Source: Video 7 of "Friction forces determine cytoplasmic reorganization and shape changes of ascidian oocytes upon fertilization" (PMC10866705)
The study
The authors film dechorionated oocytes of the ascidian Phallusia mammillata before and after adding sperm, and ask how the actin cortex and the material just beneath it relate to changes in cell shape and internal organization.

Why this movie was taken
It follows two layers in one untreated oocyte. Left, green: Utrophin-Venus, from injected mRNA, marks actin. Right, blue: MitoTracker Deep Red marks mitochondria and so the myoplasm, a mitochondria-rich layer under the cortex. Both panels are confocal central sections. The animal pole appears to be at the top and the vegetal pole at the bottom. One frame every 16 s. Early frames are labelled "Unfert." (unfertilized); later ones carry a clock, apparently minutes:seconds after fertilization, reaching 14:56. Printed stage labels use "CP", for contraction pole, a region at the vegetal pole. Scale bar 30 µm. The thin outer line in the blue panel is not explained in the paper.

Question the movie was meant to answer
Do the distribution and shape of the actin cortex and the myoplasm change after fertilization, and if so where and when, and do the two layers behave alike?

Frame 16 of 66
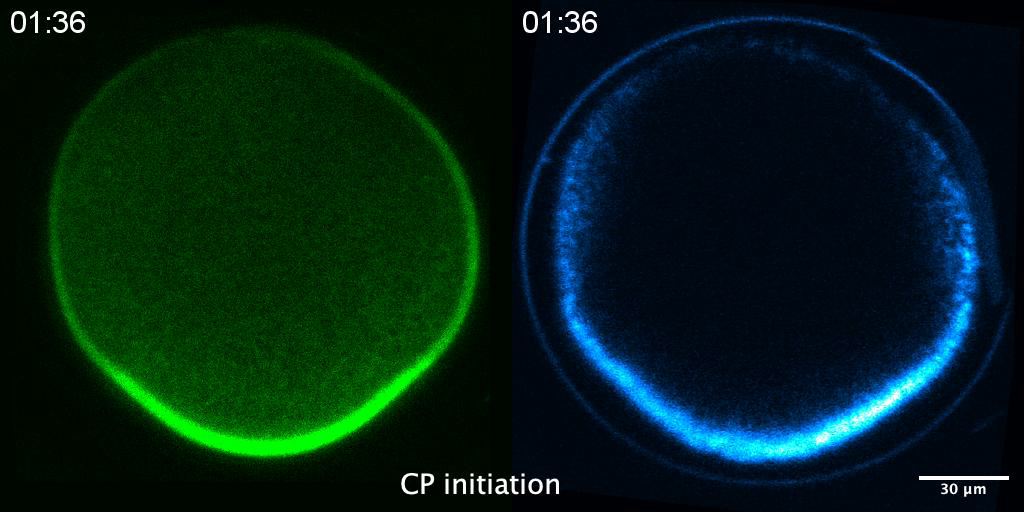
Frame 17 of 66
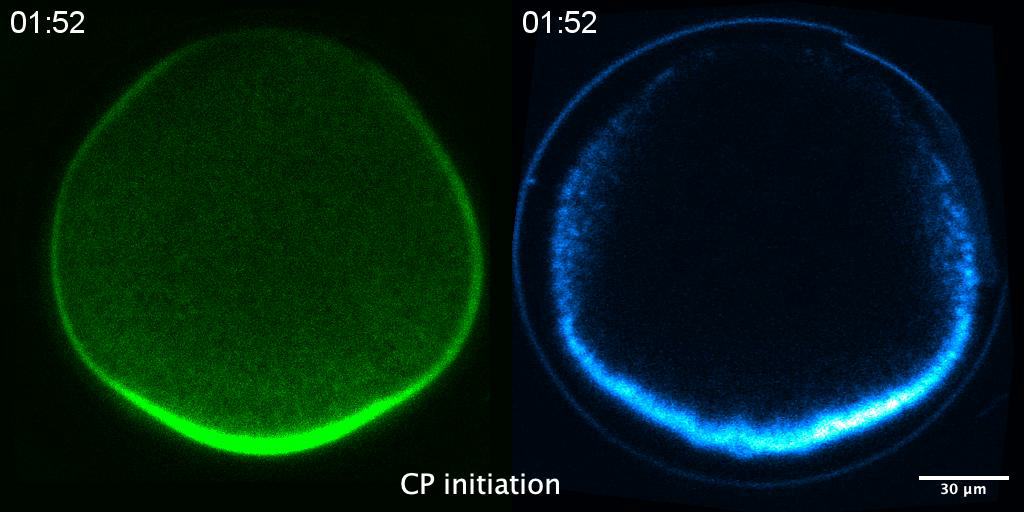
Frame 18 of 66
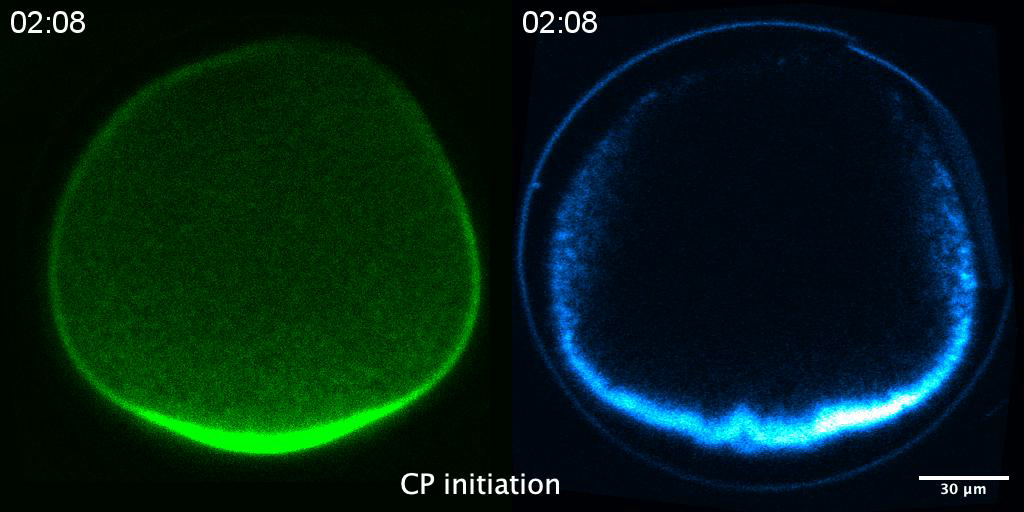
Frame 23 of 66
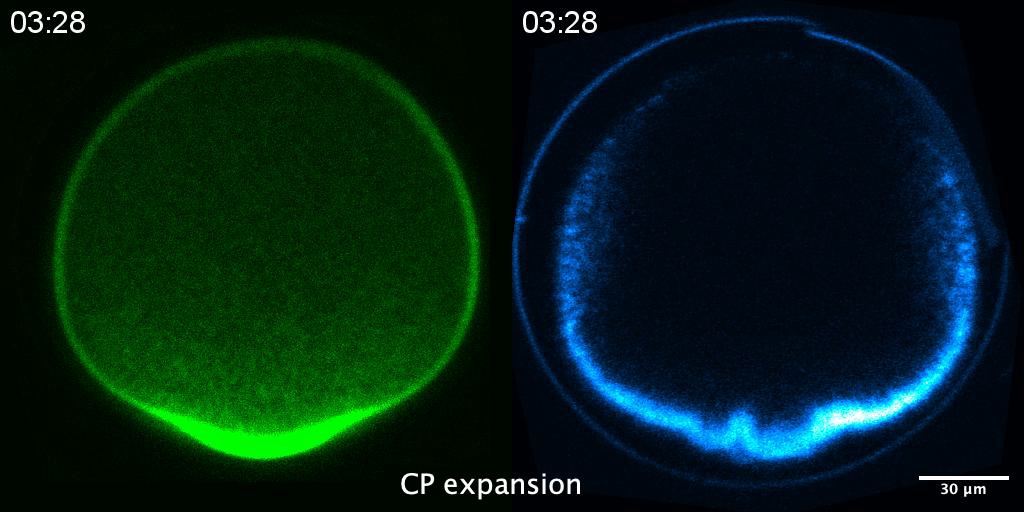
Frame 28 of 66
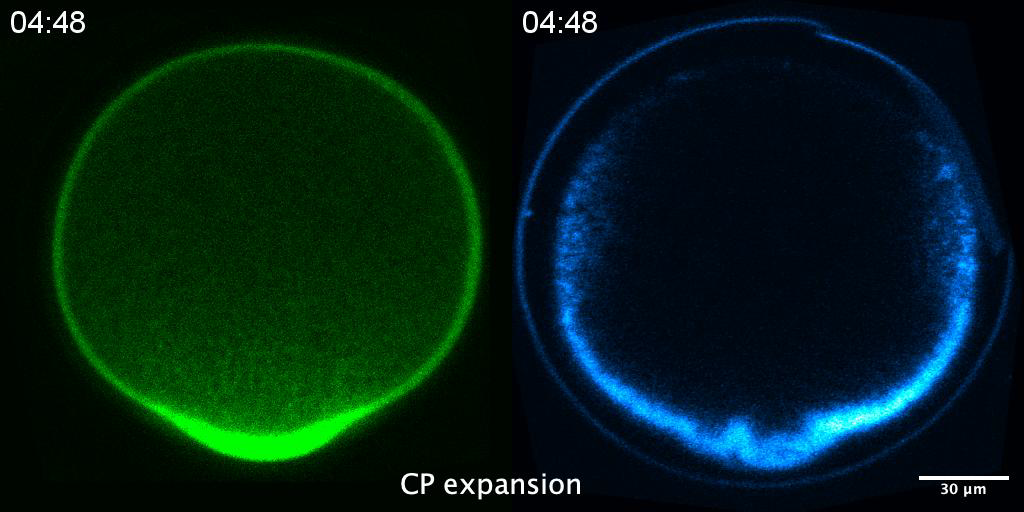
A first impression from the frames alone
The myoplasm folds inward while the cortex over it stays smooth. Frames show: the mitochondrial band is slightly uneven at 01:52, forms a sharp chevron-shaped inward fold at 02:08, and keeps it in nearly the same place until about 05:36, while the outer actin outline stays convex and smooth. The fold appears after about 80 s of vegetal convergence and packing. Inference: a layer compressed lengthwise by the contracting cortex is buckling. The background only asks whether the two layers behave alike, and this is the clearest sign that they do not. One section cannot tell a ridge, a ring and a dimple apart.

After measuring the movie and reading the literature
Mitochondria-rich layer buckles under a smooth cortex
About two minutes after fertilization, the mitochondria-rich layer at the bottom of this one sea-squirt egg folds inward while the actin cortex over it stays smooth, and this is the result the source paper made the movie to show.

At fertilization an ascidian oocyte contracts toward its vegetal pole. The actin cortex gathers there as a cap, and the mitochondria-rich myoplasm beneath is crowded into the same region. The first reader noticed that the myoplasm folds inward while the cortex stays smooth.

What is seen, in one oocyte and one section: before fertilization the myoplasm's midline departs from a smooth curve by about 0.5 µm. The fold reaches 1.1 µm at 01:52, 2.3 µm at 02:08, about 3 µm until 03:12, and is still 2.0 µm at 05:36 before fading. From 02:08 to 05:36 both faces of the myoplasm are displaced beyond their unfertilized maximum in 14 of 14 frames; the actin edge is in 0 of 14. The reader missed a second undulation, a weaker crease that lasts to the end, and the concave shoulders of the cap.

What speaks against a pure fold: the inner face moves three times as far as the outer, the crest is brighter and thicker, and the raw myoplasm-to-actin length ratio did not rise, staying at 0.96-1.00. My length test is weak, because it uses fixed angles in imperfectly registered panels, while the local midline does gain 3-4%. Packing clearly contributes, and I lowered my confidence accordingly.

The cause is not tested by this movie. Compressive buckling remains the best explanation, at about 80%. One aspirated unfertilized oocyte folds at the pipette, and one ionomycin-treated oocyte folds beneath a vegetal actin band. The centrifuged movie is not a clean negative, and no movie showed the myoplasm of a second normally fertilized oocyte. The paper adds frequency and amplitude in 14 oocytes, flow strongest while the fold forms, stiffness measurements and a friction model.

None of this is new. The movie's own caption says the myoplasm buckles, the text says the myoplasm but not the actin cortex buckles, and Figure 5 shows what appears to be this same oocyte with an arrowhead on the fold. Extended Data Fig. 7 plots both layers by position.

One detail I did not find in the passages read: the fold weakens by 06:40, yet a crease stays within 103-108° in 21 of 21 later frames. A lasting weak spot is possible. But a second crease of similar depth sits at 76-78°, so the two edges of a residual bulge explain it as well. It is a lead only, which tracking folds in the authors' 14 oocytes would test.

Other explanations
1. Mitochondrial packing or thickening with little bending, about 15% as the main cause. For: inner face moves three times as far as the outer; crest is brighter (integrated about 2400 against 1500-1870) and thicker (15.2 against 10-12 µm) in frames 19-22; the raw length ratio did not rise. Against: the outer face is also dented beyond its unfertilized maximum in 14 of 14 frames, and a radial cut through a bent band also looks thicker.
2. Focus shift or section sliding onto an existing irregularity, about 4%. Against: flat in frames 1-16; grows as actin gathers; the paper's 10-slice sum projection of what looks like the same oocyte still shows the folds.
3. Noise, saturation or registration artefact, about 1%. Against: about 5 times the unfertilized amplitude, and left of the saturated zone.
4. A cortical furrow carrying the myoplasm in. Excluded within resolution: actin edge above its unfertilized maximum in 0 of 14 frames.

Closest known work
Nearest: PMC10866705 (opened; the source): same movie, same observation, same mechanism, more oocytes and perturbations. Nothing of the reader's finding is left as new. What I did not find in the passages read is one fold's position followed over time.
PMC6018151 (opened by keyword): reconstituted contracting actomyosin sheets buckle. Differs: the contractile sheet itself buckles, in vitro.
PMC8884010 (opened by keyword): actin and myoplasm relocation in Ciona eggs; no buckling in the passages returned.

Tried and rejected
First edge measurement gave an outer dent of about 5 µm, and a check a drop in crest intensity; both came from a background window overlapping the fold, redone in checks. Actin excess-length values of 4-8% (frames 11-12 and after 36) appear to be lettering or stray edges in the measured window; the narrower window in a check gives at most about 0.9%. The raw length-ratio test failed to show excess myoplasm length and is reported as evidence against. The persistence correlation was weakened by its unfertilized baseline. Search for mechanical memory of folds in eggs gave nothing relevant.

